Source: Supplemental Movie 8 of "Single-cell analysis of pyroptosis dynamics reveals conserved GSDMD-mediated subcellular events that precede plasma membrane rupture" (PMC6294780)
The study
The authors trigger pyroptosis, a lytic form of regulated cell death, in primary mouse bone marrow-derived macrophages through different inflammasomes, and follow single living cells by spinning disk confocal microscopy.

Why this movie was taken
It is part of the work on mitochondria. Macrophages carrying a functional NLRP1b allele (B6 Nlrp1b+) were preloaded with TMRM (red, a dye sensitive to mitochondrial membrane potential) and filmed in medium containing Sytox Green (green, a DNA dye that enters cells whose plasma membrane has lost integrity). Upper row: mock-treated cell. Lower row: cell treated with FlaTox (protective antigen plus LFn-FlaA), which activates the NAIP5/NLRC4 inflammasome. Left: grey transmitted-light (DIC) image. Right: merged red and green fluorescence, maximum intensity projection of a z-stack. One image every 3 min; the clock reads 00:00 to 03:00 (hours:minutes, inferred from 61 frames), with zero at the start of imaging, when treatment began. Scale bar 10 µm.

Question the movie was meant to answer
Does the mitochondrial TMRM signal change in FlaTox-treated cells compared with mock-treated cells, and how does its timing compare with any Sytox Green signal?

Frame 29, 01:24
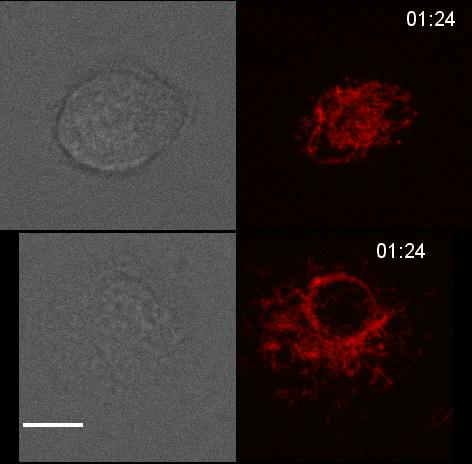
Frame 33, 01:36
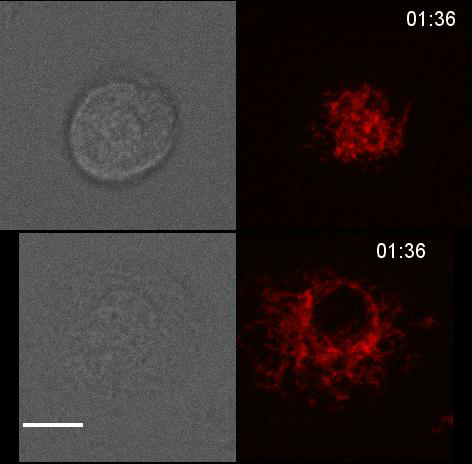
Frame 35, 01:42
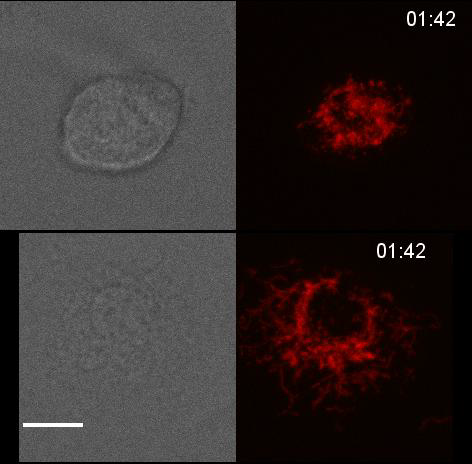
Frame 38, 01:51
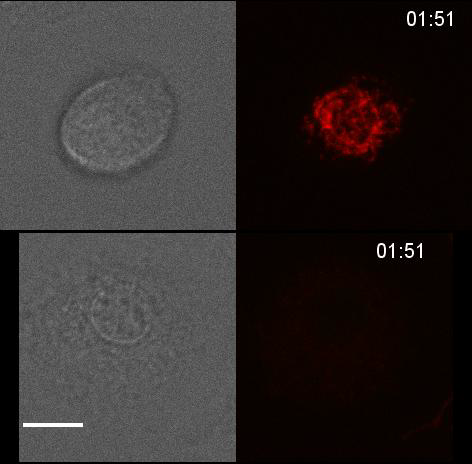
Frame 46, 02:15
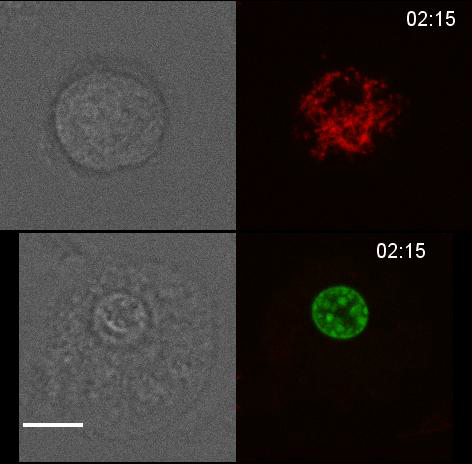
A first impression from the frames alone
Nuclear and cytoplasmic optical contrast switches on with TMRM loss, before Sytox staining. Seen: the treated cell is almost invisible in transmitted light until 01:48. At 01:51 it shows a sharp nuclear outline with internal spots and granular cytoplasm, while Sytox is absent. The texture stays for the rest of the movie. Inference: ion and water flux, or loss of small solutes, may change the refractive index of cytoplasm and chromatin before the DNA dye is detectable, giving a label-free marker earlier than Sytox. A focus change could contribute, but the contrast lasts while the earlier fluctuations came and went.

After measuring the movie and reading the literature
Dying macrophage's nucleus stands out before dye shows
In six of six filmed macrophages dying by pyroptosis the cell's transmitted-light texture rose and stayed high, and in five of the six the rise at the nucleus came one to six frames before a DNA dye became visible inside; the cause was not tested.

What could not be tested comes first. Refractive index was not measured, no through-focus series exists, and the only gasdermin-deficient cell did not die. Cause is therefore open.

What is seen is solid for a small sample. Pyroptotic macrophages die through membrane pores, and the paper orders the steps by fluorescent dyes. In the FlaTox cell, transmitted-light texture at the nucleus jumped from 3.3 to 5.4 between 01:48 and 01:51 and stayed high, as TMRM collapsed in the same interval. Sytox crossed threshold one frame later, and extrapolation places its start about midway. The lead here is at most one frame, and most frames the reader listed already contain Sytox.

Across six dying cells, from FlaTox, LeTx and transfected LPS, a lasting texture switch was present in six; in six living cells, including one GSDMD-knockout, it was absent. At the nucleus, the change came before Sytox in five of six: by one frame in the main movie, two in Movie 7, three in Movies 9 and 10, and six in Movie 19, where it starts as whole-cell contraction. Movie 14 went the other way by one frame. The strongest switch was at the nucleus in only four of six, and the cytoplasmic part was not detected in Movies 7, 9 and 10. Living cells also show large passing rises, and raw contrast does not separate the groups.

The likely reading is that the physical collapse of the cell alters optical contrast at once while a DNA dye at 10 nM needs time to accumulate. A change of height that brings the nucleus into the DIC plane is a serious rival. Nothing shows that the membrane still excluded Sytox at that moment; DiPeso and colleagues, with more dye, saw TMRM fall within about a minute of dye entry.

The source paper does not remark on it but prints it: Fig. 4a, 4c and 8a show ringed nuclei with the dye dark. Fig. 6a shows a cell whose DIC body fades instead, and Supplemental Fig. 3 shows TMRM lost at very different lead times, so this movie's tight timing is not general. Nuclear rounding is placed with Sytox in the text, from 10-minute sampling; Movies 9 and 10 suggest slightly earlier. Label-free optical change before dye uptake is known from other deaths. This is a repeatable, modest new case of a known kind.

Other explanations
1. Cell height/shape change moves the nucleus into the fixed DIC plane: about 25% as main cause, likely contributor. For: DIC seems single-plane (inference); the paper measures swelling; Movie 19's first rise is plainly contraction; living cells show big transient rises, GSDMD-knockout best step 1.67 and mock Movie 14 1.36. Against: lasting in 6 of 6 dying, 0 of 6 living.
2. Dye-detection lag makes the order, with Sytox permeability starting at the same moment: about 60% for the main movie, compatible with the best explanation. For: back-extrapolated onset near frame 38.5; DiPeso saw TMRM begin to fall within one minute of Sytox Blue influx, 1 µM dye. Against: gaps of 2-6 frames in four other cells.
3. Nuclear rounding/condensation alone: about 10%. For: compact nuclei before green in Movies 9 and 10. Against: main nucleus still large and oval at onset; cytoplasm also changes.
4. Microscope focus drift: about 5%. For: no focus lock stated in passages read; background texture in the main panel rises slightly (4.66, 4.85, 5.21 at frames 37-39), partly because that region can include cell edge. Against: timing follows organelle-dye loss in separate recordings.
5. Compression, splicing, display scaling: under 2%. No duplicate frames, stable mean.

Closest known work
Nearest: PMC6294780 (source, opened) prints the nuclear DIC outline with dye dark (Figs 4a, 4c, 8a) but does not name or measure it.
PMC5682879, DiPeso 2017 (opened by passages): pyroptotic macrophages; swelling and TMRM loss coincide with permeability, dyes enter by size. Differs: TMRM falls within a minute of Sytox Blue; no DIC texture timing in passages read.
PMC3269420 (opened by passages): digital holography flags neuronal death long before trypan blue, ascribed to water entry and lower index. Same principle; different cell, trigger, method.
PMC6994697 (opened by passages): quantitative phase imaging of apoptosis versus lytic death; density falls around PI onset. Same idea; prostate lines, not inflammasome pyroptosis.
PMC11174527 (opened by passages): holotomography of fixed cells; pyroptosis not measured.
PMC8413278 (abstract only): holography separates apoptosis and necroptosis.
Left as new: only the frame-by-frame measurement that plain DIC texture switches lastingly in 6 of 6 pyroptotic and 0 of 6 living cells, with nuclear lead over Sytox in 5 of 6.

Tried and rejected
Against or failed: (a) whole-panel maximum contrast does not separate dying from living: best step 1.44 main FlaTox, 1.26 mock, 1.67 knockout, 1.14 in the Movie 9 dying cell. (b) Movie 14: DIC threshold one frame after Sytox; lasting switch weakest, 1.22 at frame 27, after Sytox. (c) In Movie 7 the position-free best window (frame 30) lies on vesicles away from the nucleus, and in Movie 14 it is off the nucleus; it is at or near the nucleus in 4 of 6 (main, 9, 10, 19). So the lasting-switch count concerns the cell, not always the nucleus. (d) Ring fitting and most TMRM-void sizes failed. (e) Cytoplasm detector found no onset in Movies 7, 9, 10, so the 'cytoplasm' half of the finding is weak outside the main movie. (f) A check masks misaligned in the main movie and Movie 9; Movie 19 mask failed there and was redone in a check (baseline 4.80 ± 0.45; 7.34 at 35, 12.67 at 37, 14.99 at 41; Sytox 9.4 at 41). (g) 'Sytox absent' holds for frame 38 only.

